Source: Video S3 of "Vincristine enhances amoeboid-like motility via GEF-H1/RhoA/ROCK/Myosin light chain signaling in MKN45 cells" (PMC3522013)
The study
The authors treat cultured MKN45 human gastric adenocarcinoma cells with anti-cancer drugs that act on microtubules or DNA, and test whether the drugs influence the cells' invasive ability, shape, movement and related signalling. Vincristine is a drug that depolymerises microtubules.

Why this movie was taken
To watch directly how single cells behave inside a three-dimensional gel. Cells were mixed into 50% Matrigel with 15 µM vincristine, flattened under a coverslip in a glass-bottom dish, covered with serum-containing medium and kept at 37°C. This is one of two movies of the vincristine condition; an untreated control was filmed separately. Single panel, differential interference contrast (DIC), greyscale, ×100 objective; no fluorescent marker. Images were taken every minute for 1 h, and the movie plays 1 h in about 9 s, so many file frames are repeats. No clock or scale bar is visible in the first and last frames; the time between adding the drug and the first frame is not stated.

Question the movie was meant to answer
How do the outline, surface and position of a vincristine-treated cell in a 3D gel behave over one hour?

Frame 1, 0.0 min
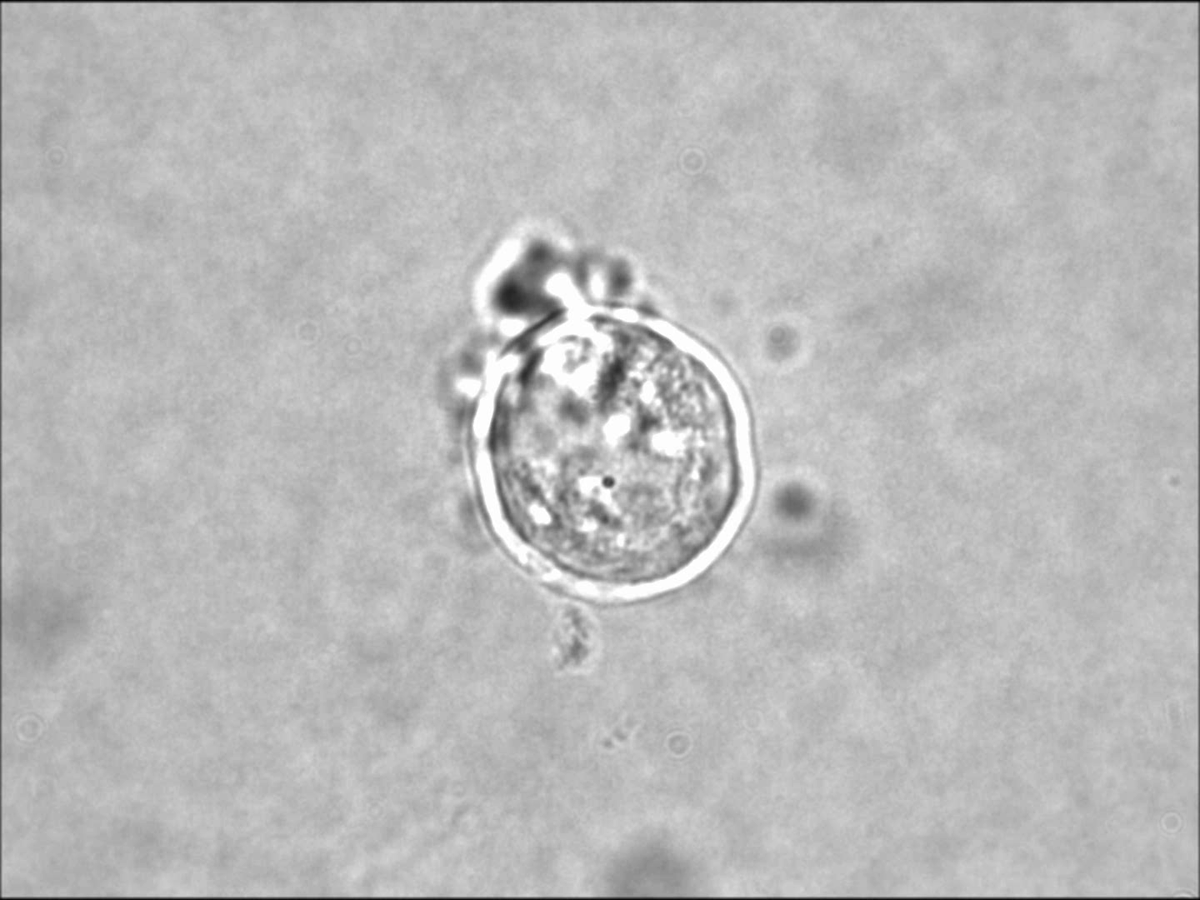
A single MKN45 gastric cancer cell sits in Matrigel, a basement-membrane gel rich in laminin and collagen IV. Its shape depends on an actomyosin cortex that pulls inward under the plasma membrane, balanced by internal pressure, while microtubules organise organelles and hold back contractility. In other cells, depolymerising microtubules frees the activator GEF-H1, which switches on RhoA and ROCK and so raises myosin II tension. A tense cortex can tear or detach from the membrane, and cytoplasm then pushes out a bleb. Such blebs can drive amoeboid movement if they are stable, polarised and gripped by the matrix. The movie therefore asks whether a vincristine-treated cell keeps a still surface, blebs in place or travels.

At this first time point the cell is nearly spherical, with a smooth, continuous margin around most of its circumference and no lamellipodium or long protrusion, as expected of a cortex under fairly even tension. The cytoplasm is crowded with granules and refractile bodies, probably vesicles or lipid droplets, and the nucleus cannot be clearly outlined. One side carries a cluster of rounded lobes, which may be blebs, though attached debris or fragments could look the same; only their movement will tell. Because drug exposure began earlier, the round shape cannot yet be credited to vincristine, and cells freshly suspended in gel are often round anyway.

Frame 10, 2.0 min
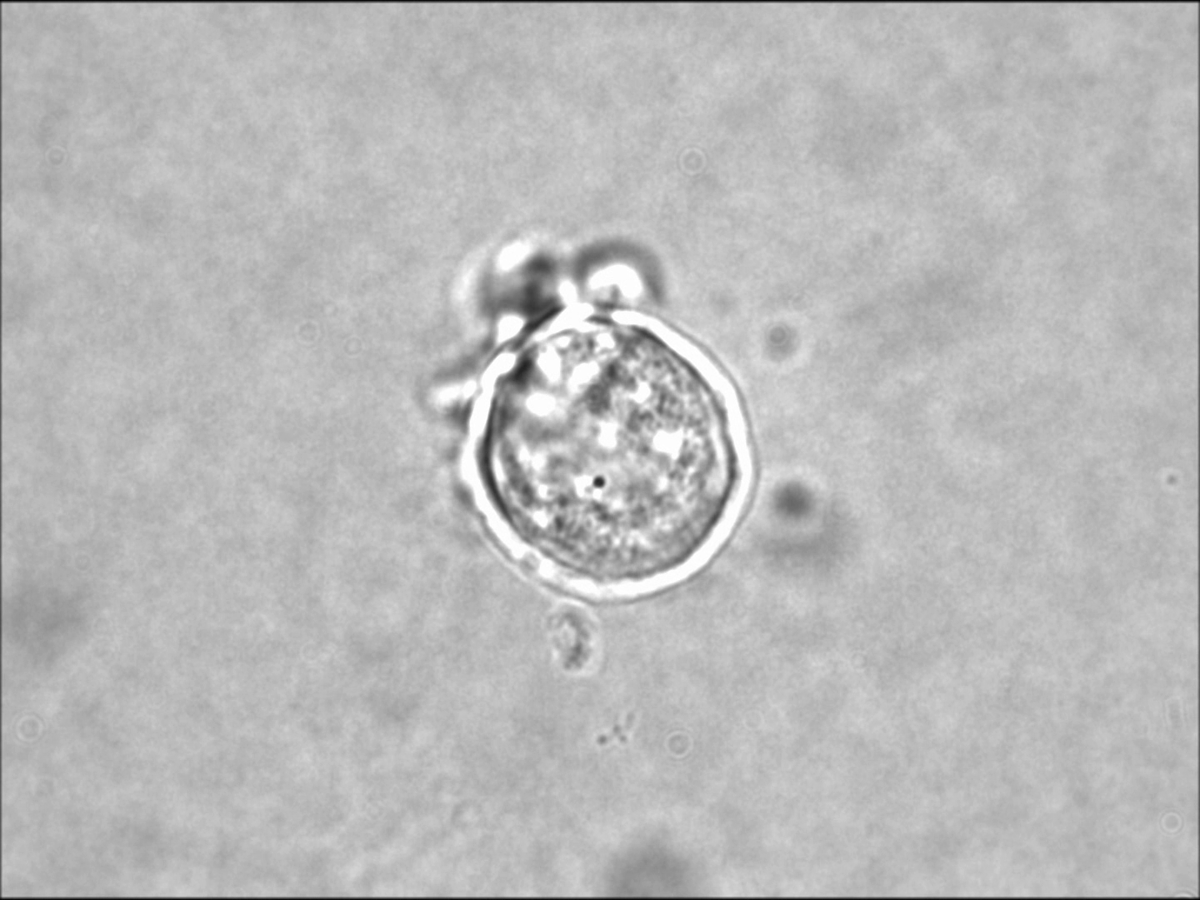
The cell is blebbing: within about one frame interval, a small lobe in the cluster swelled into a broad, rounded bulge, while the lobe beside it changed outline and lost contrast, so it is shrinking or moving out of focus. This settles the earlier doubt for at least part of the cluster, since inert debris would not inflate. A second, smaller bulge rose on the neighbouring flank and had largely flattened a minute later, and a lobe close by became a narrow projection.

Swelling in a minute or less fits pressure-driven cytoplasm lifting membrane off the cortex. In other blebbing cells, actin and myosin then reassemble under that membrane and pull it back, which probably explains the brief flank bulge. Activity stays on one side, perhaps where the cortex is weakest or most contractile, while the opposite margin remains smooth. Cytoplasmic granules rearranged, but the body held its place among the surrounding gel particles, so blebbing is not yet producing travel. Without the control, vincristine cannot be named as the cause.

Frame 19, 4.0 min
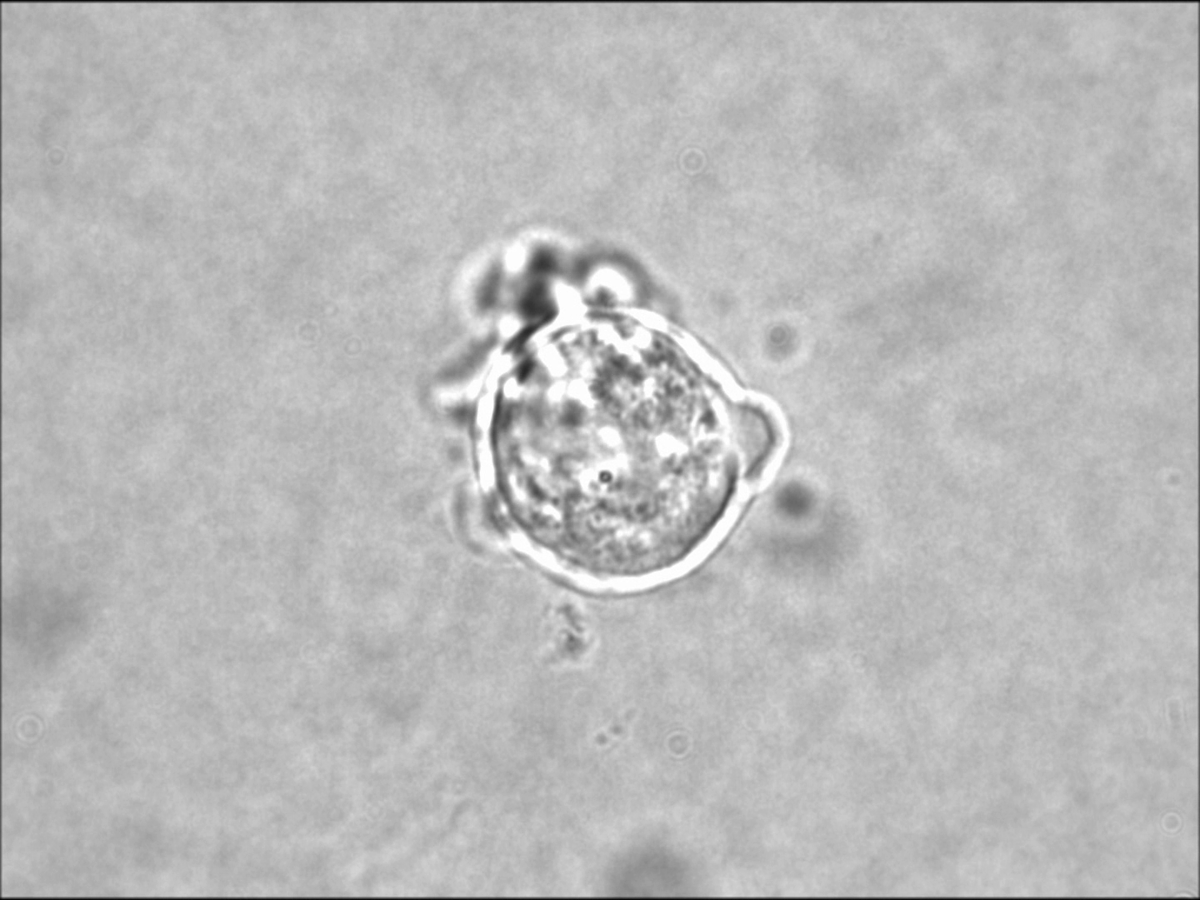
The cell has now blebbed on a flank that had stayed smooth: within about one frame interval, a rounded bulge rose from the margin roughly opposite the narrow projection and about a third of the way around the circumference from the main cluster. This corrects the earlier view that activity is confined to one side, so the cortex can probably give way at more than one site.

The new bleb is clear, while the granules stop near the body's former edge, where a faint boundary crosses its base. That fits fluid cytosol pushing membrane outward while larger organelles stay behind, perhaps held back by the old cortex; they may also simply not have had time to enter. A fainter, out-of-focus lobe appeared on another flank, and the larger rounded lobe in the old cluster shrank, although a focus change could contribute.

The cell body stayed in place among the gel particles. Blebs at scattered sites would push in different directions, giving no clear leading edge so far.

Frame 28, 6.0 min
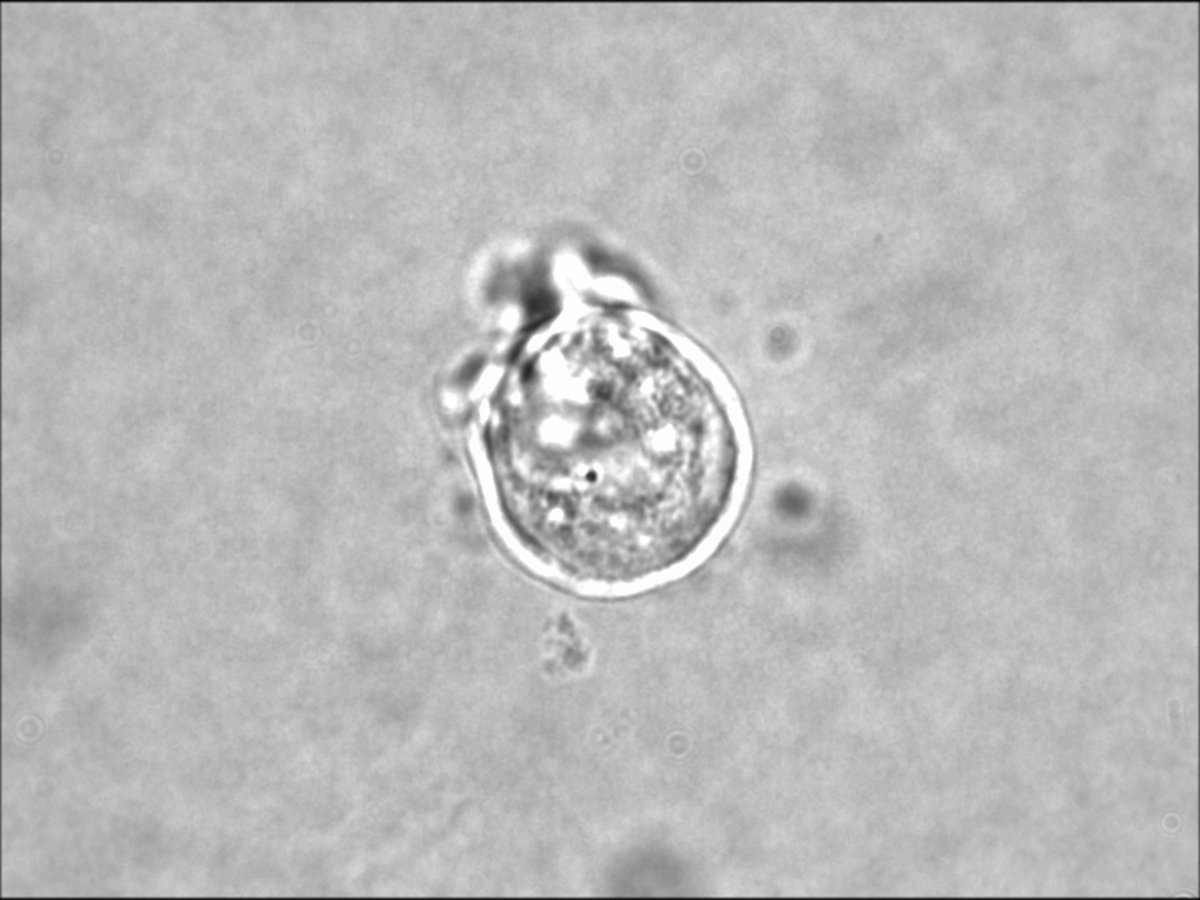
The cell has taken back the bleb on the flank across from the narrow projection, completing a rise-and-retract cycle there. The bulge, which had appeared within about one frame interval, first became a low, broad peak with no narrow neck, and about a minute later that margin was smoothly curved again. In other blebbing cells, expansion stops after about 10 to 30 s, an actin cortex re-forms inside the bleb and, over the next 1 to 2 min, probably under myosin contraction, draws it back (PMC4632591); the same process probably acts here. A thin granule-poor strip remains inside the restored margin, so organelles have not fully refilled that region.

Across the cell, the narrow projection near the cluster gave way to a small rounded lobe, and a larger lobe in the cluster flattened. The faint flank lobe also disappeared, although some focus drift makes that less certain. The rest of the body did not follow the retracted bleb and stayed among the same gel particles, so this bleb reversed instead of becoming a leading edge.

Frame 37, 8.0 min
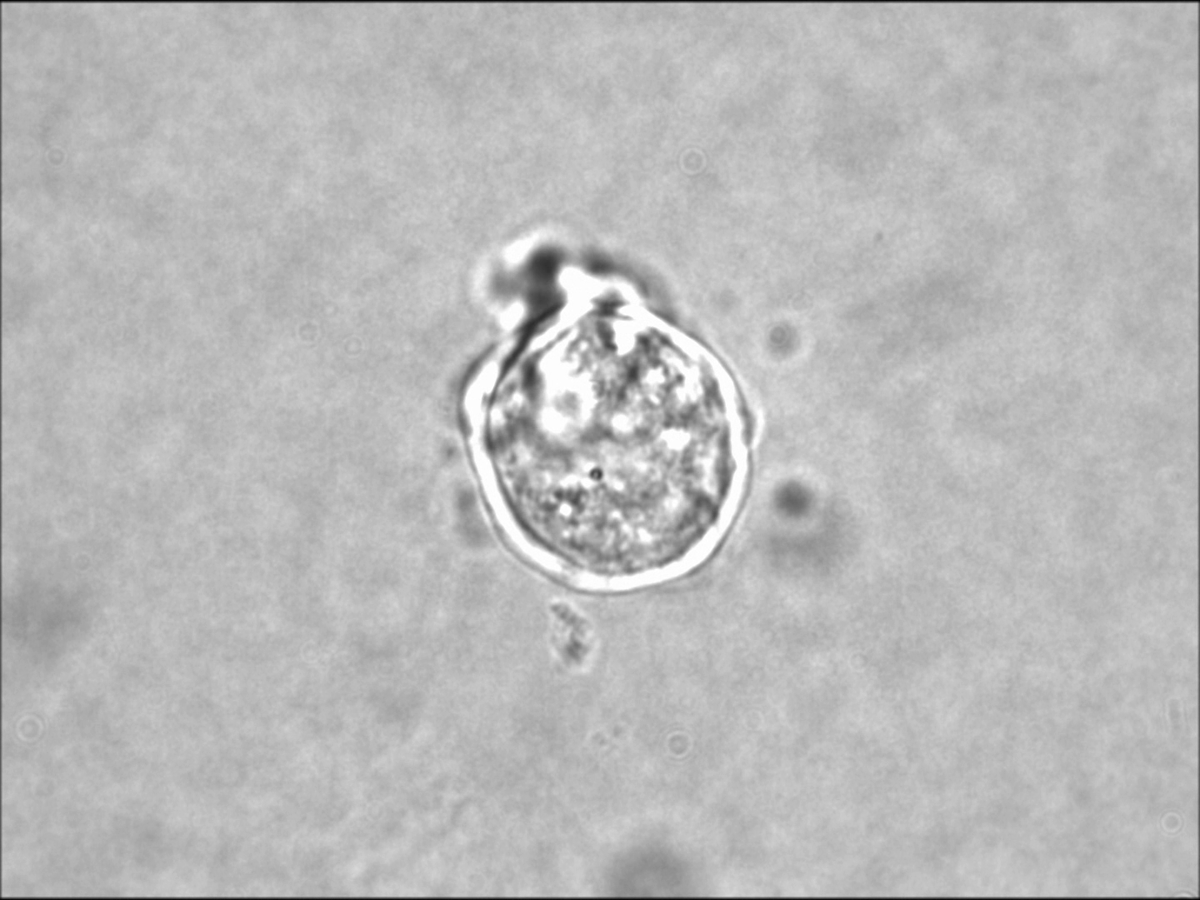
The cell keeps remodelling its surface in small steps. The small rounded lobe on the flank beside the cluster persisted for about a minute, then disappeared by the next new image. The margin there is now a continuous, slightly angular shoulder, as expected if actin and myosin pulled the membrane back, although some focus change could hide a remnant.

At about the same time, a low bulge appeared on the opposite flank, beside the granule-poor strip left by the earlier retracted bleb. The cortex there may not have fully recovered and so probably yields more easily, but one recurrence is weak evidence. The strip itself is now less distinct, so granules have probably begun to refill it.

The main cluster changes outline but persists, making it longer-lived than the isolated blebs; some of it could still be attached debris. Large refractile bodies also shift inside the cell, showing that its contents are mobile. The body remains essentially in place, so these scattered, short-lived bulges still produce no clear travel.

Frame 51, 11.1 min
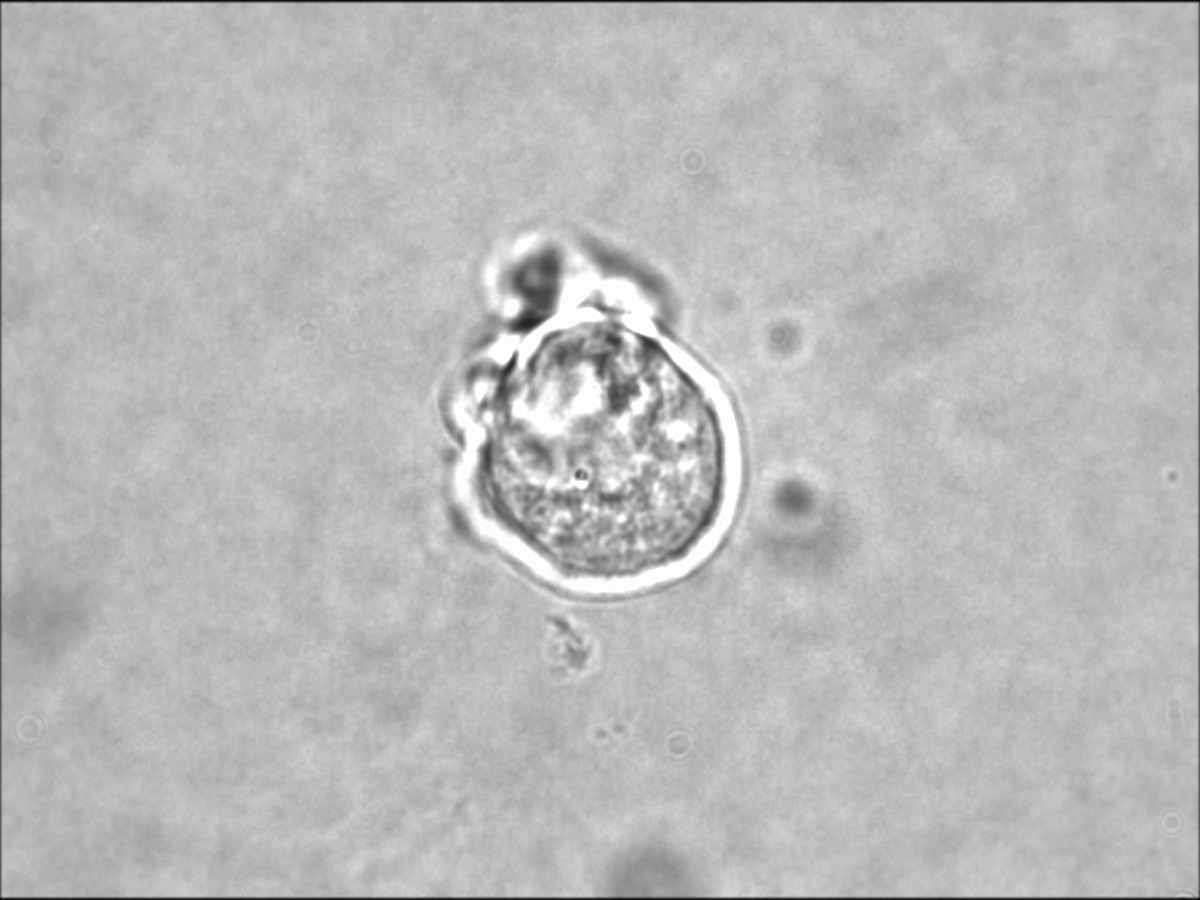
The cell has moved its blebbing from one flank to the other. The low bulge beside the former granule-poor strip broadened into a blunt peak, with granules close behind it, and by about 10 min that margin was smooth again. Its life of roughly two minutes fits the same pull-back by actin and myosin inferred earlier.

As that flank settled, small lobes emerged from the angular shoulder beside the cluster, where an earlier lobe had vanished. A larger bulge then appeared farther along this flank within about one frame interval. By 11 min it was lower, while its neighbour had swollen into a clear, rounded lobe, leaving a notch between them. Neighbouring patches of cortex thus yield and recover out of step, probably under local control, although cytosol pushed out of one lobe could help fill the next. Renewed blebbing at the shoulder again hints at a weakened site.

The body looks slightly narrower, but a focus change could explain this. It shows no clear net travel.

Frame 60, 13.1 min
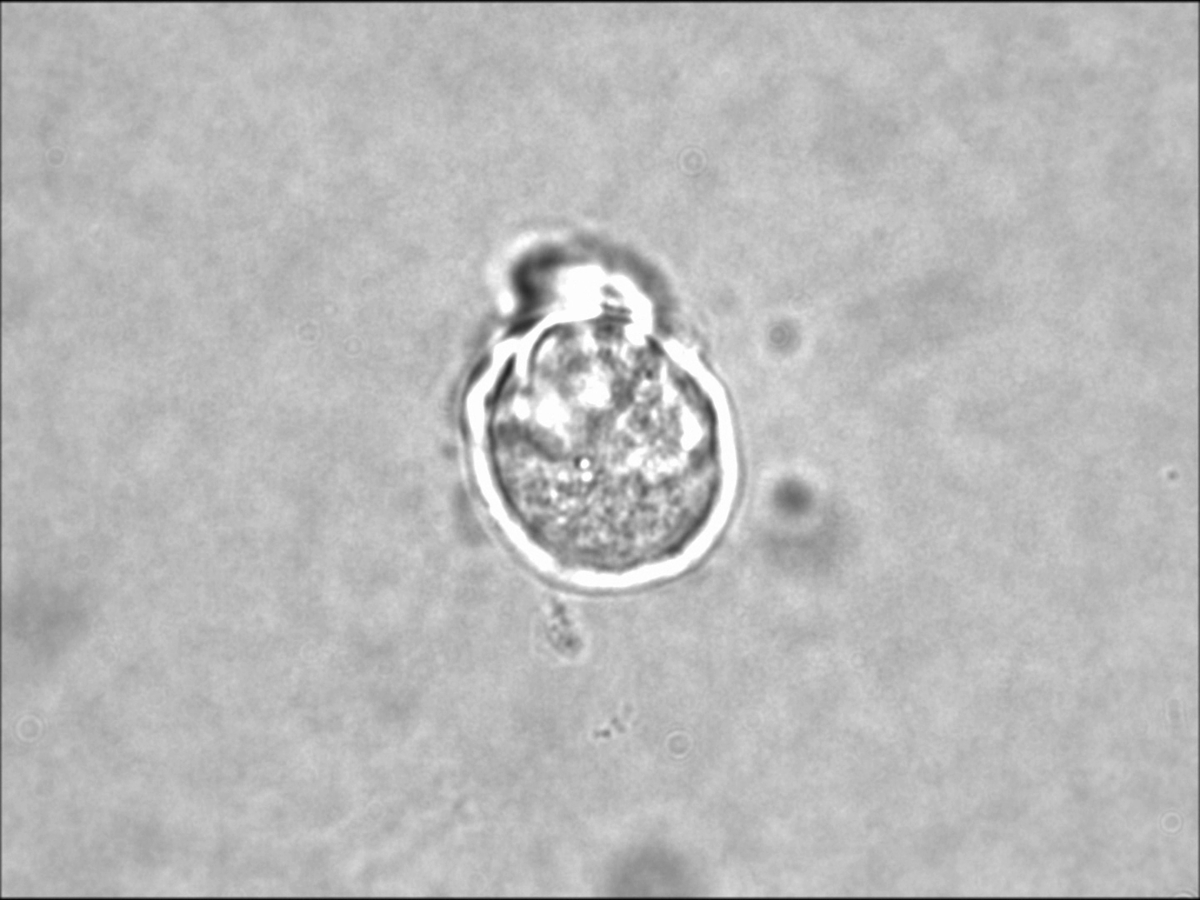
The cell has taken back the lobes on the flank beside the cluster and is blebbing again at the cluster itself. By about 12 min the two lobes and the notch between them had become one broad, low shoulder, with granules and refractile bodies close behind it. By 13 min this shoulder was nearly level with the body. Its smoothing over successive minutes fits actin and myosin rebuilding a cortex and drawing the membrane in, as inferred for earlier blebs, although focus change may hide small remnants.

As that flank settled, a rounded lobe enlarged at the base of the cluster. Cytosol displaced from the flank could have helped fill it, but a local break in the cortex would explain it equally well. The swelling supports the view that this end of the cell yields repeatedly.

Refractile bodies regrouped inside. A fragment beyond the opposite end shifted slightly toward the cell, perhaps through gel strain or loose drift. The body shows no clear net travel.

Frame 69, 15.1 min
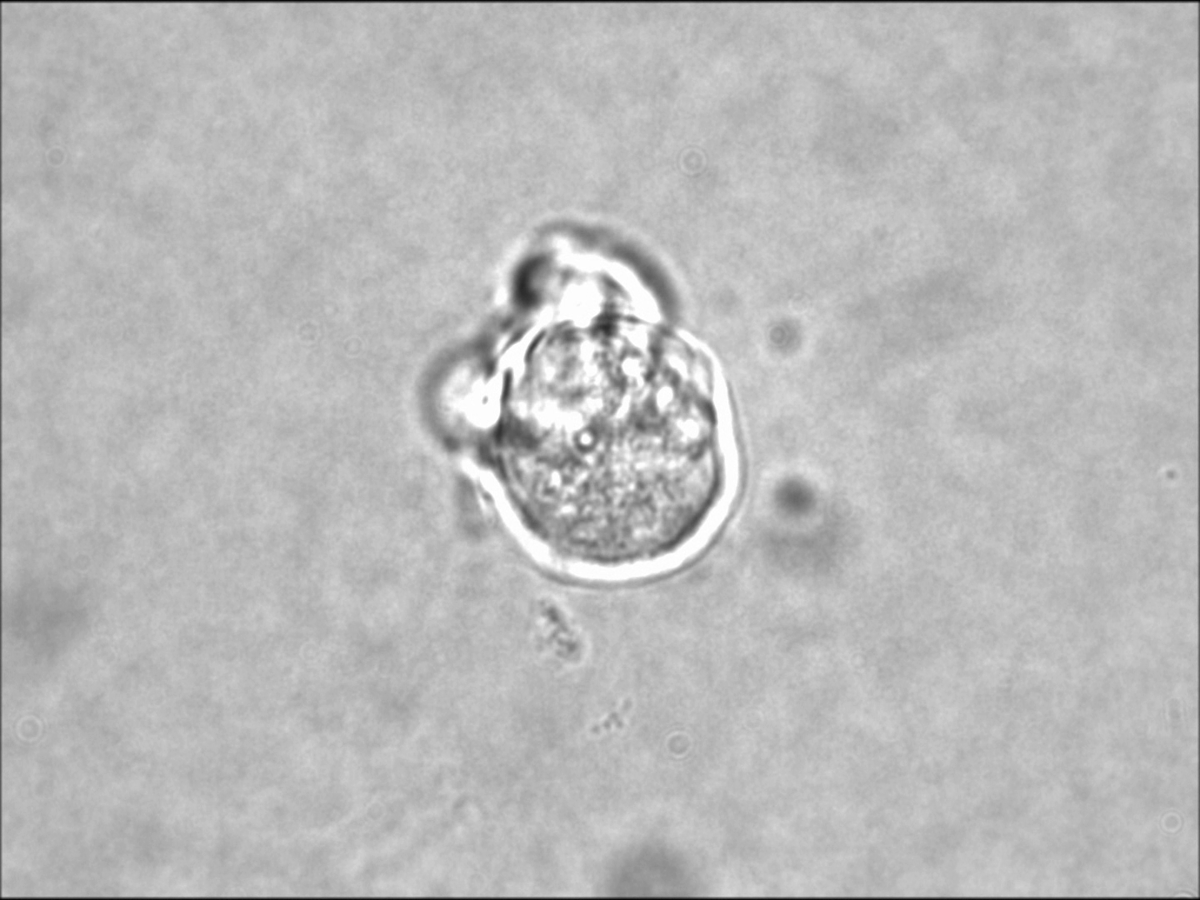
The cell has inflated blebs on both flanks of the cluster within the same one-minute interval, so at least two patches of cortex can yield together. This weakens the idea that blebbing simply passes from one flank to the other as lobes empty, and fits a rise in pressure across the cell acting on several weak sites, although independent local failures remain possible.

The two blebs then behaved differently. One began as a small, clear sphere with a narrow base. A minute later it had become a low, broad cap with a granule-poor rim, while refractile bodies had moved in close behind. Its membrane probably peeled farther from the cortex as the dome flattened, or the body contour rose to meet it. The larger, out-of-focus bulge on the other flank persisted, above a notch in the margin.

The cluster's outer lobe also expanded. The far margin shifted only slightly, so the cell shows no convincing travel.

